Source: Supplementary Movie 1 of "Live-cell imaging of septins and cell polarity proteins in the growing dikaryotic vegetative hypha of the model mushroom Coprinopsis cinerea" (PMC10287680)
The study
The authors tag septins, cell polarity proteins, actin and nuclear proteins with fluorescent proteins and film them in living hyphae with two nuclei per cell (dikaryotic), which grow at the tip and divide with the help of a clamp cell.

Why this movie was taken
It compares two of the five septins in the apical cell. Strain Dik#5 carries EGFP-CcCdc11b (green) and mCherry-CcCdc3 (red); the vectors insert at random, so untagged native septins are also present. Spinning-disk microscopy. Four stacked strips show the same field: EGFP-CcCdc11b, mCherry-CcCdc3, Merge1 (both colours), and Merge2 (both colours over what looks like a transmitted-light image). Yellow arrowheads mark the place where the clamp cell emerges; white bars in the upper panel mark a large dark area that the authors' label says corresponds to the nucleus. The file opens with a text card. One image every 20 s, 1.9 h in total, shown at 20 frames/s. Scale bar 10 µm.

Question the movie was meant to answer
Where are the two septins in the hypha over time, and do their locations match or differ?

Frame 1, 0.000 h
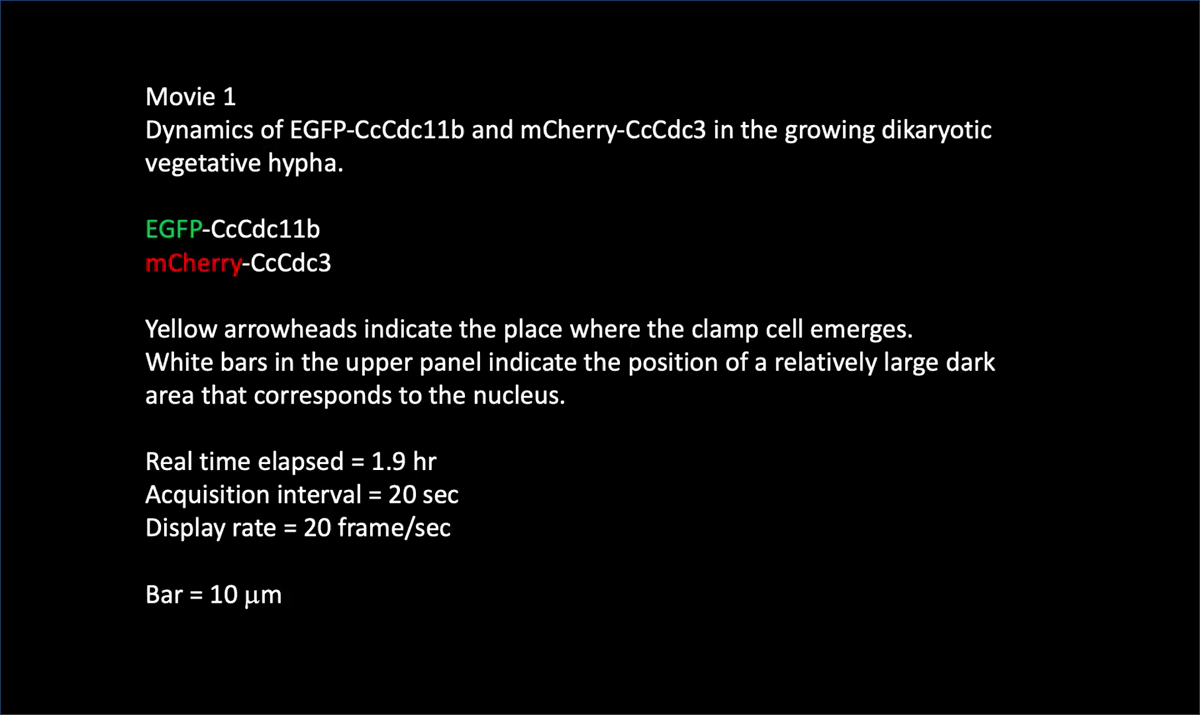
The system is the apical cell of a Coprinopsis cinerea dikaryon, a hypha carrying two genetically distinct nuclei. The cell elongates at its tip, where vesicles deliver membrane and wall material. In dikaryons generally, a clamp cell buds from the side of the hypha before mitosis. The two nuclei then divide in synchrony, one near the clamp and one in the main hypha. Septa close off the clamp and the main hypha, and the clamp fuses with the subapical cell to hand over its nucleus, so each daughter keeps one of each type.

Septins are GTP-binding proteins that join into rods and polymerise on membranes as filaments, rings or collars. In other fungi they mark growing tips, branch bases and division sites. Cdc3 and Cdc11 share a complex in yeast, so CcCdc11b and CcCdc3 would be expected to overlap largely here; a mismatch could mean differing assemblies. Because untagged native septins compete for places in the filaments, the tags report location better than total amount.

No cell is visible yet: this frame is only the text card, so the hypha's growth and division state are unknown. The card says a large dark area corresponds to the nucleus, which would fit cytoplasmic septin being excluded from it.

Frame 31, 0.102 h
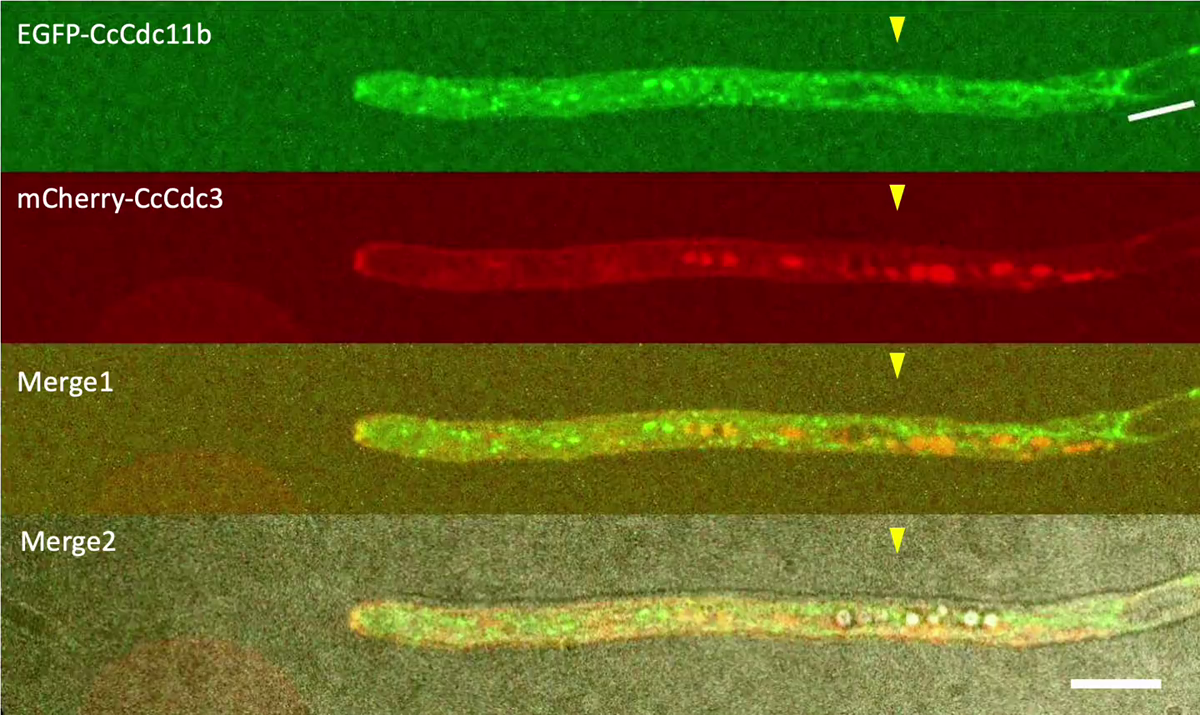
The apical cell is in interphase-like tip growth, with CcCdc3 clearly gathered where it is polarised. CcCdc3 forms a thin cap at the apex, more than twice as bright as the cytoplasm behind it, and continues faintly along the cortex. CcCdc11b overlaps it at the cap but is only slightly brighter there than in the cytoplasm, so the match at the tip is partial. A shared septin assembly on the tip membrane, which may help keep growth focused there, would fit if much of the EGFP belongs to a large cytoplasmic pool that hides it. With only a text card before it, elongation cannot yet be measured.

Behind the tip the two signals diverge. CcCdc11b fills the cytoplasm and forms many small puncta, while mCherry collects in larger bodies further back, many without matching EGFP. These are probably vacuoles: mCherry resists acid and proteolysis better than EGFP, so they need not be CcCdc3 assemblies.

No clamp bulge or septin collar is visible at the marked site, about 60 µm behind the apex. The dark, nucleus-assigned region lies behind that site, edged by CcCdc11b; the second nucleus cannot be identified.

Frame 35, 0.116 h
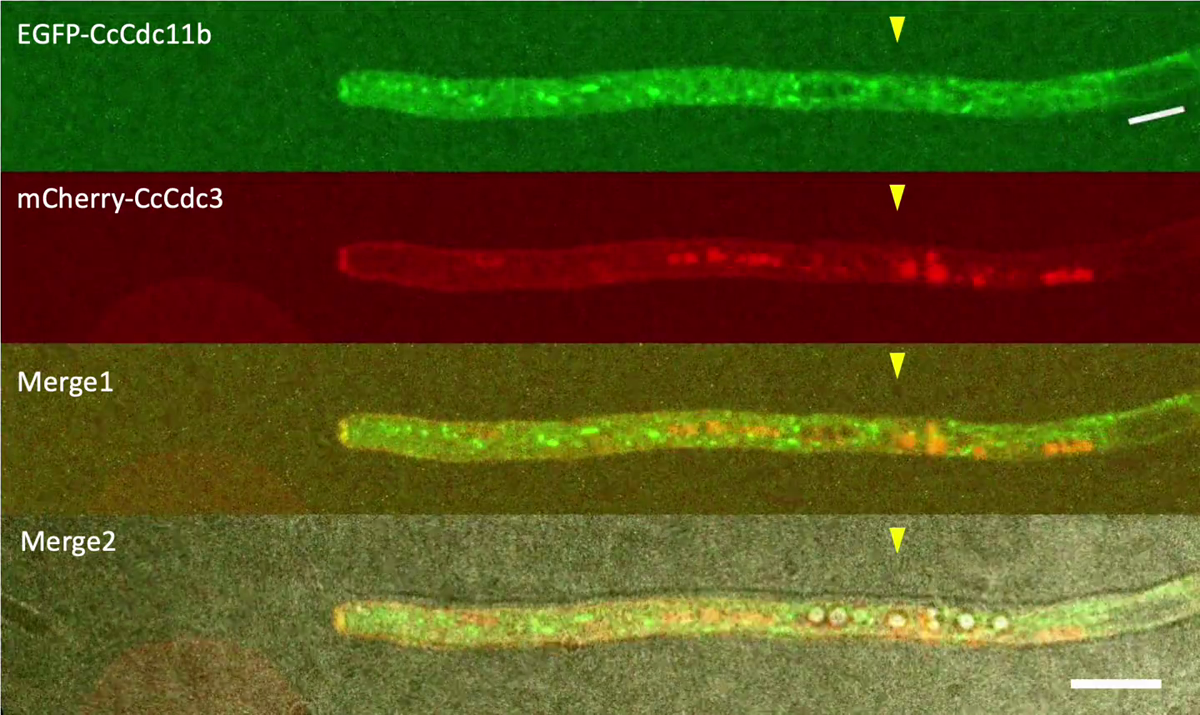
The apical cell is extending at its tip: the apex advances about 1.7 µm in under a minute, roughly 2 µm/min, confirming the tip growth inferred earlier. The thin CcCdc3 cap stays at the apex, with CcCdc11b overlapping it, so the septin assembly keeps pace with new membrane. Subunits probably exchange or reassemble there as vesicles fuse, although this movie cannot show turnover.

Behind the tip, the CcCdc11b puncta and mCherry-rich bodies rearrange separately, with the bodies regrouping near the clamp site. This mobility suits organelles carried by motors or cytoplasmic flow better than stable cortical septin filaments. Just ahead of that site, refractile granules match round gaps in CcCdc11b, so they are probably lipid droplets or vacuoles that exclude it.

The nucleus-assigned dark region persists, but its leading edge loses the bright, forked CcCdc11b border and becomes tapered. The nucleus or surrounding cytoplasm may be shifting, or focus may differ. No clamp bulge or septin collar has appeared.

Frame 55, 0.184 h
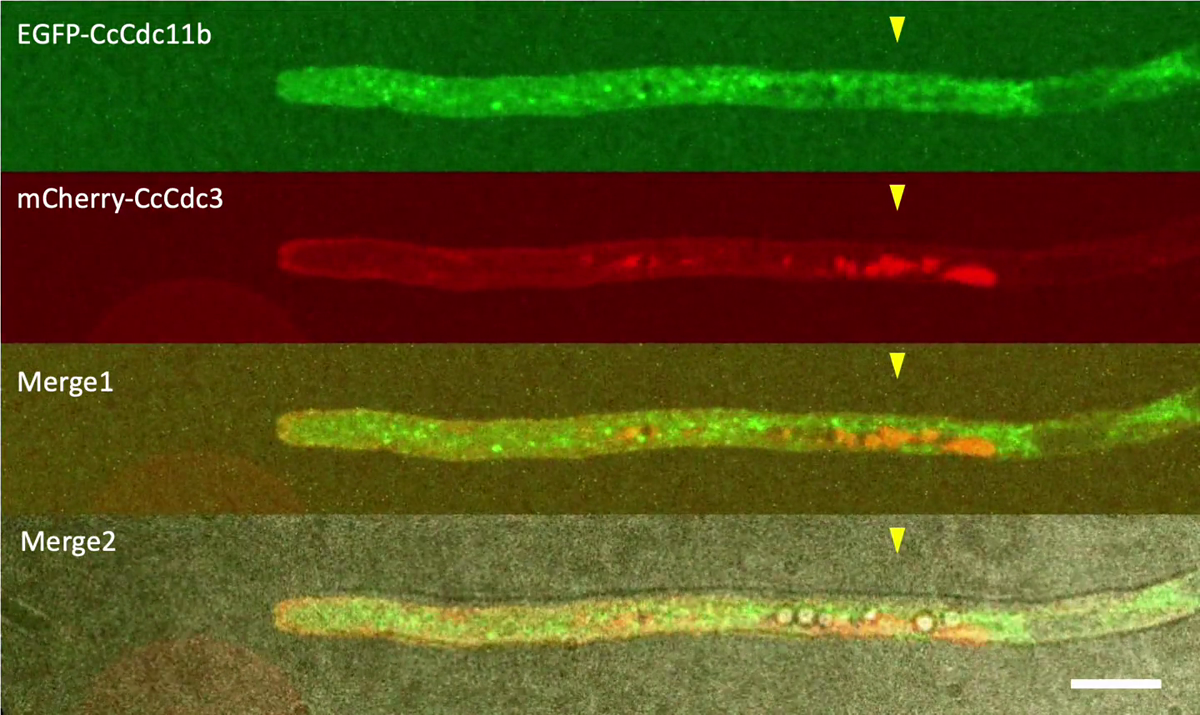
The apical cell keeps extending while its contents move forward with it. The apex advances about 7 µm in 4 min (roughly 1.7 µm/min), and CcCdc3 still lines the tip and flanking cortex. CcCdc11b remains mostly cytoplasmic and punctate, with a less distinct cap.

The nucleus-assigned region travels tipward too. Its leading edge shifts about 9 µm, slightly more than the apex, and CcCdc11b now fills the cytoplasm behind it. This supports real movement, probably along microtubules with dynein as in other fungi, though bulk flow could contribute. The forked CcCdc11b border has returned, so its earlier loss was a passing change in shape or focus.

Just ahead of this region, separate mCherry-rich bodies become a thin strand and then gather into one large body lacking comparable EGFP. Stretching and apparent fusion strengthen the vacuole interpretation, while the refractile granules also drift tipward. The marked site shows neither clamp bulge nor septin collar.

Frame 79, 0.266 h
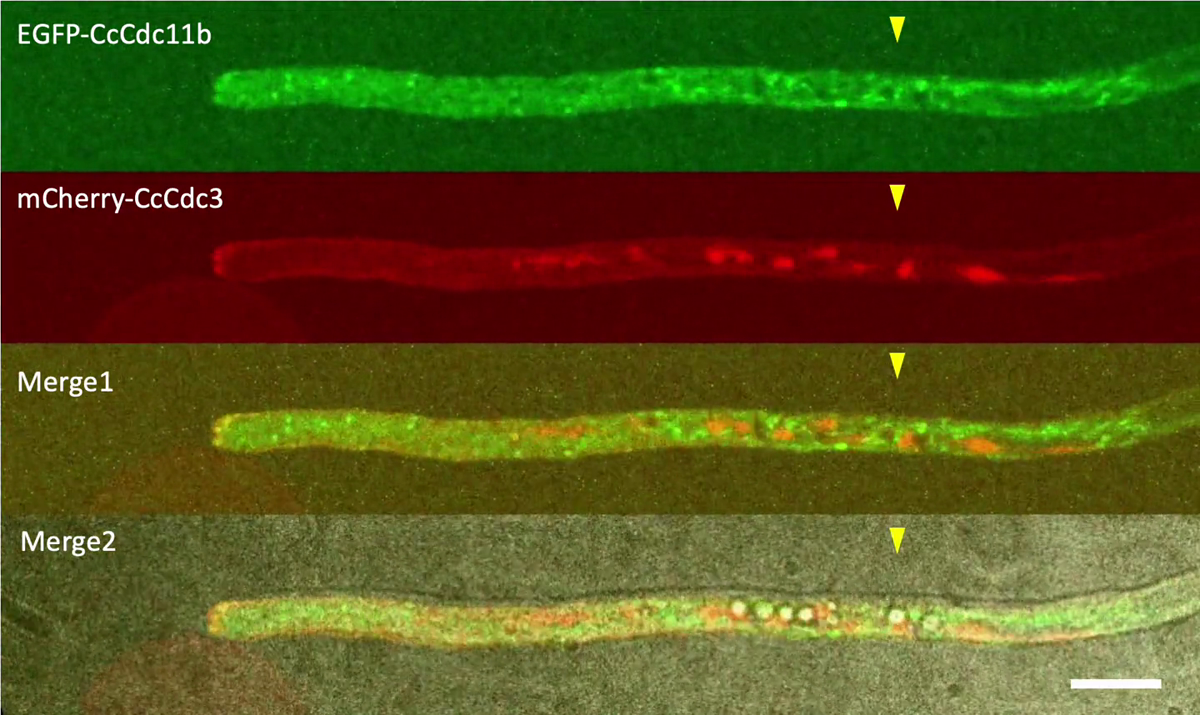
The apical cell keeps growing while its organelles redistribute along its length. The apex advances about 7 µm in 5 min (roughly 1.4 µm/min), with CcCdc3 still concentrated at the extreme tip and CcCdc11b overlapping it, so the shared polar location persists.

The nucleus-assigned region moves tipward and lengthens, from about 7 to 11 µm by the authors' bars, with CcCdc11b-rich cytoplasm along its flanks. Pulling on a deformable nucleus could explain this. The region then loses clear borders as CcCdc11b streaks cross it; the nucleus may have shifted, narrowed or left focus, so this is not evidence of mitosis.

The large mCherry-rich body stays near the clamp site and sends a thin tail rearward beside that region, while smaller bodies spread tipward. This opposing movement argues against bulk flow alone and fits tubular vacuoles. CcCdc11b streaks between these bodies lack matching CcCdc3, and may be cytoplasm squeezed around organelles rather than septin filaments. No clamp bulge or septin collar has appeared.

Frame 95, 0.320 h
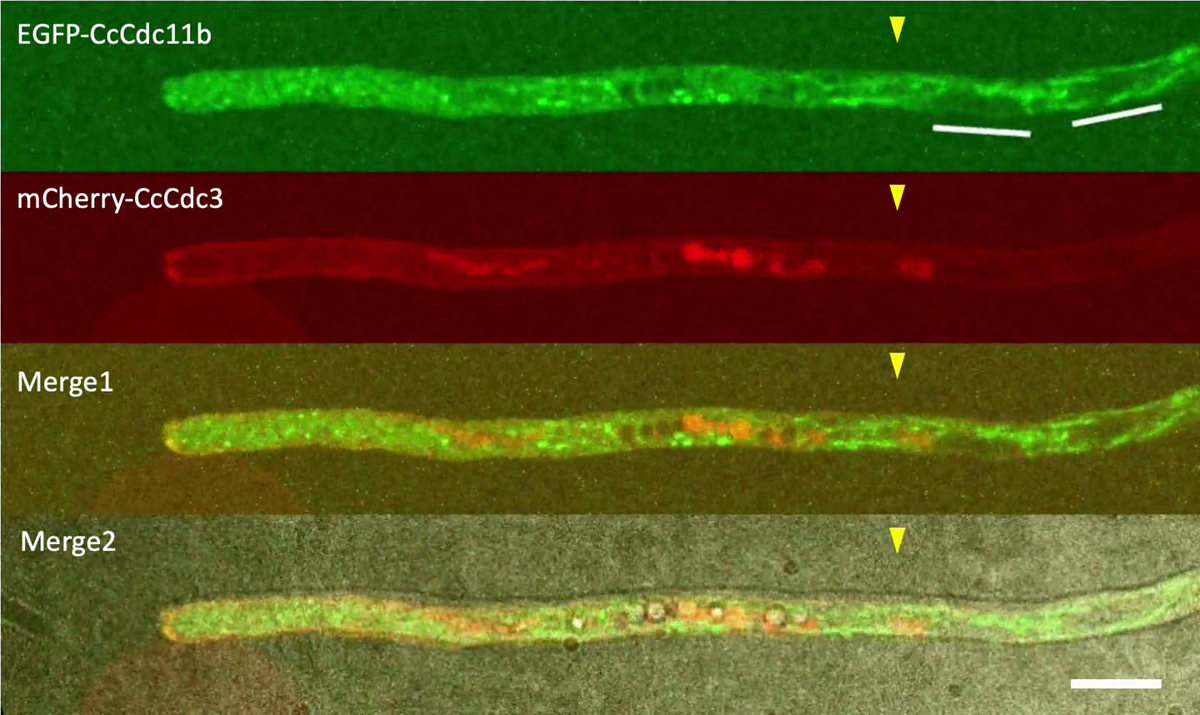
The dikaryon's nuclear pair is now moving toward the future clamp site. A second nucleus-assigned region is marked behind the first, both about 10 µm long, with CcCdc11b-rich cytoplasm between them. Over the last 2 min or so the leading region's front advances about 6 µm, against 4 µm for the apex, and stops short of the clamp site by about 4 µm. Outpacing the tip suggests active pulling, probably by microtubule motors, that will place the pair for division. The reappearing borders confirm that their earlier loss was not mitosis.

The mCherry-rich bodies clear from the leading nucleus's path: the rear one loses its tail and retreats tipward. Others join into one mass near the clamp site, which then breaks into a beaded chain and runs tipward, along with the refractile granules, fitting a remodelling vacuole network.

CcCdc3 still lines the apex, which grows at about 1.7 µm/min. CcCdc11b streaks flanking the nuclei have only faint CcCdc3, and no clamp bulge or collar is visible.

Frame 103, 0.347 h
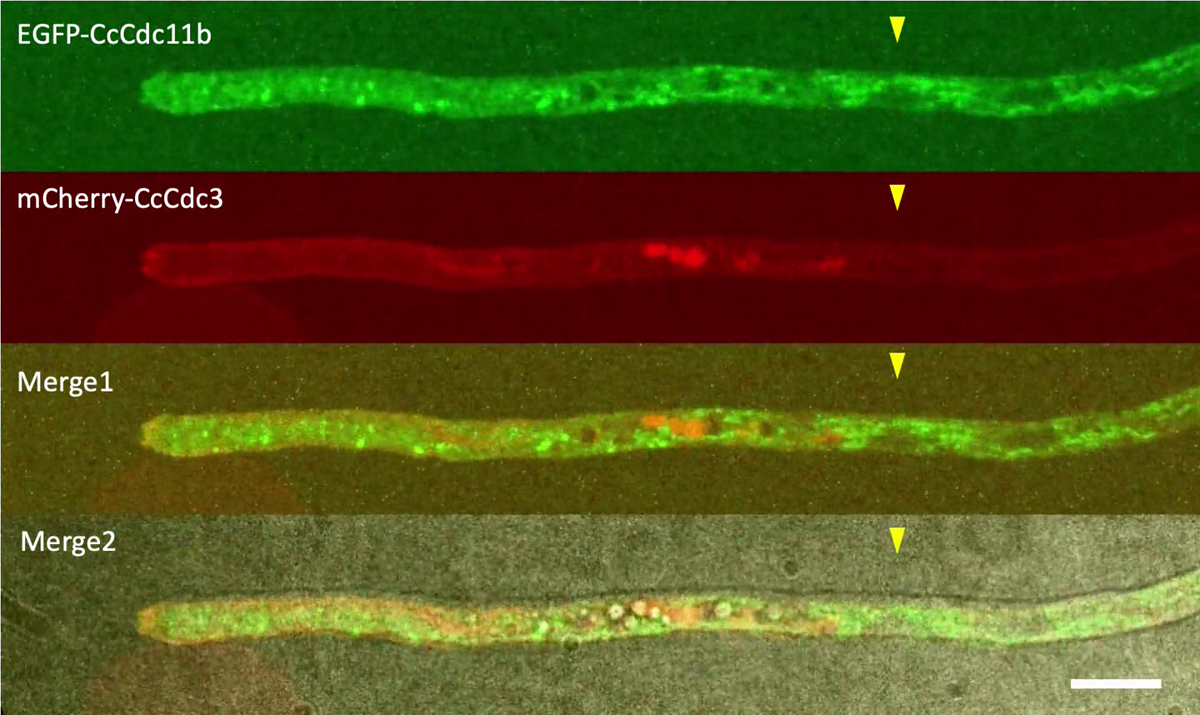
The leading nucleus has now reached the future clamp site, so its earlier stop about 4 µm short was only a pause. By the authors' bars, it shortens from about 11 to 6 µm, mainly as its rear catches up. Its front then advances roughly 3 µm in the last marked 40 s or so, while the second nucleus follows, staying about 9 to 10 µm long. The leading nucleus has perhaps relaxed from a stretched shape as pulling eased, though a tilt out of focus could also shorten it. The second region still clearly excludes CcCdc11b and the leading one does so less crisply where streaks cross it, so neither nucleus shows a sign of mitosis.

The mCherry-rich body at the clamp site first compacts, then runs about 7 µm tipward in some 40 s, several times faster than the apex grows. This leaves the site clear and suggests motor-driven transport, or displacement by the arriving nucleus.

The apex extends at about 1.6 µm/min, with a fainter but still polar CcCdc3 cap. Neither septin forms a collar at the clamp site, and no bulge has appeared, so nuclear arrival here precedes visible clamp emergence.

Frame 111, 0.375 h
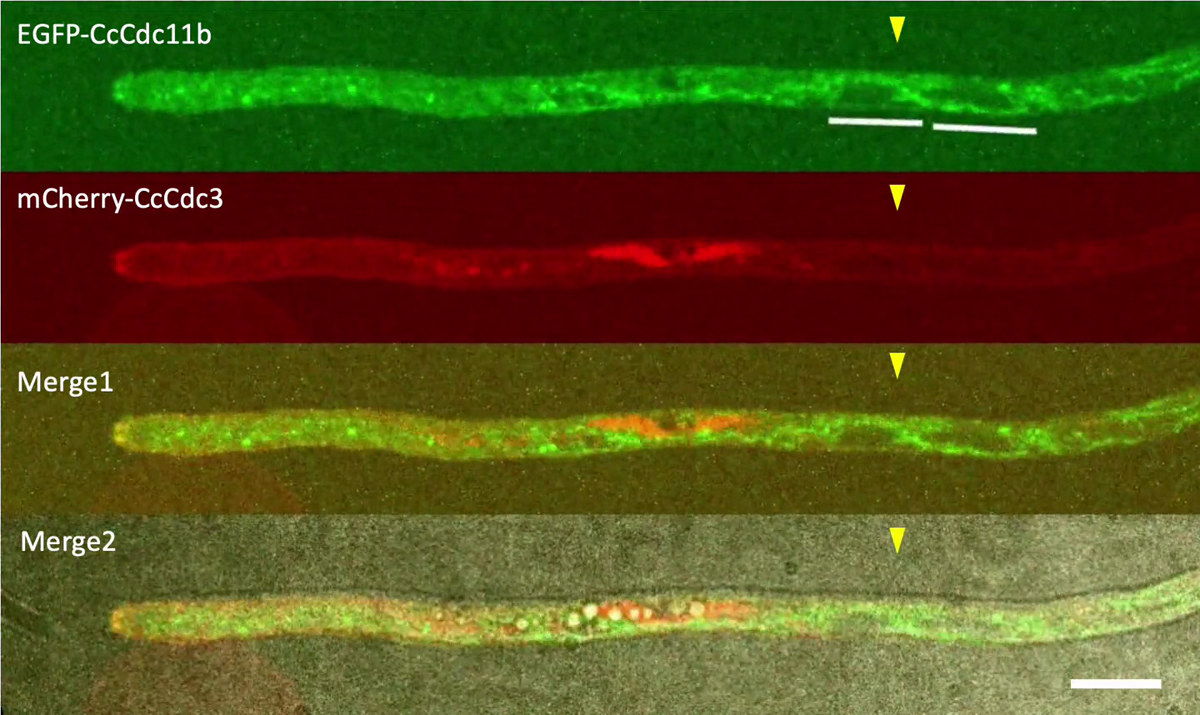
The nuclear pair is closing up at the future clamp site. The leading nucleus has stopped with its front about 7 to 8 µm beyond the site and its rear just behind it, while the second catches up. The gap between the marked regions falls from about 7 to 1 µm, steadily over some 80 s. The apex still extends at about 1.7 µm/min, so nuclear position has uncoupled from tip growth, probably because motor forces balance or anchor the leading nucleus. The leading nucleus is again about 10 µm long, so its earlier shortening was transient, which weakens the idea that it had relaxed.

CcCdc11b-rich cytoplasm first masses between the nuclei, then narrows to an oblique streak as they converge. Without matching CcCdc3, this fits displaced cytoplasm better than a septin collar. mCherry-rich bodies merge into one elongated mass whose rear withdraws about 10 µm tipward.

CcCdc3 still caps the apex; no clamp bulge has appeared, and the nuclei show no sign of mitosis.

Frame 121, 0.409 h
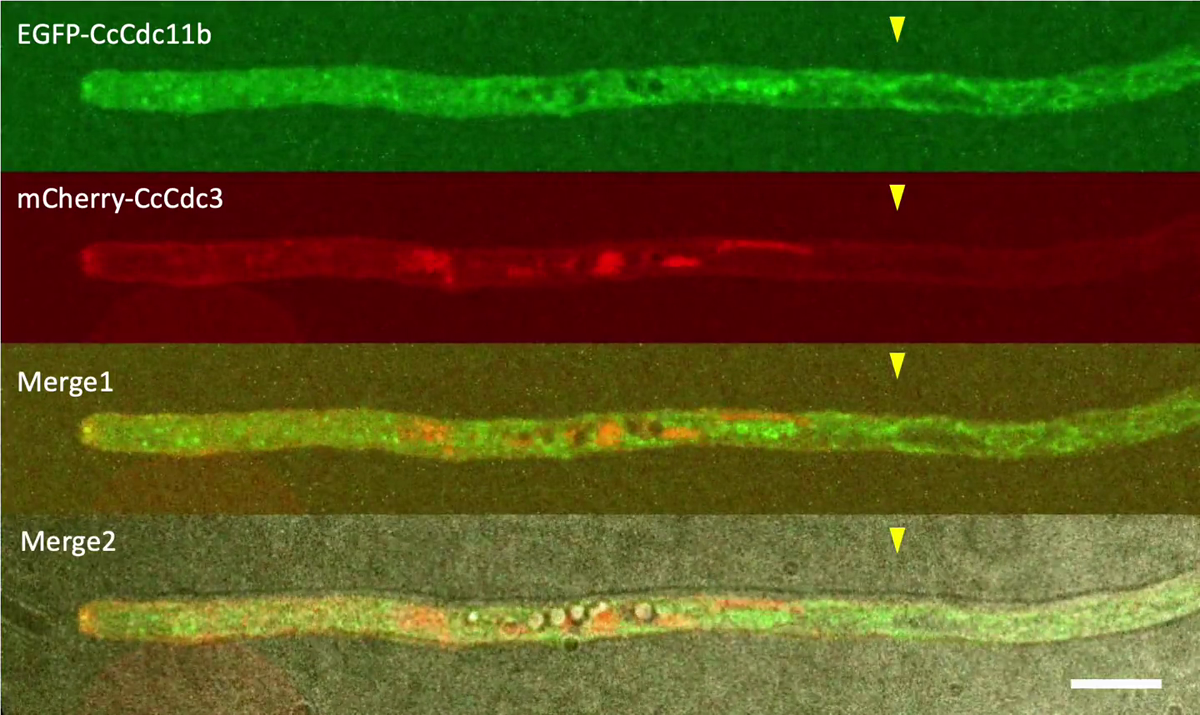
The nuclear pair is being positioned around the future clamp site rather than simply stacking up there. The leading nucleus shifts tipward until its rear is about 3 to 4 µm beyond the site, while the second nucleus's front just reaches it. This amends my earlier note, since the leading nucleus had paused rather than stopped. By the authors' bars, the gap between them widens from about 1 to 4 µm, then narrows to about 3 µm, filled by CcCdc11b-rich cytoplasm. Both nuclei shorten; the second then lengthens to about 12 µm, so they are probably pulled independently by microtubule motors.

The elongated mCherry-rich mass breaks into round bodies and others collect tipward. In the last 20 to 40 s, a strand about 10 µm long brightens along one flank ahead of the leading nucleus. It has no matching CcCdc11b, so it is more likely a vacuole tubule than a septin filament.

The apex still grows at about 1.8 µm/min, with both septins at its cap. No septin collar, clamp bulge or mitosis is evident.

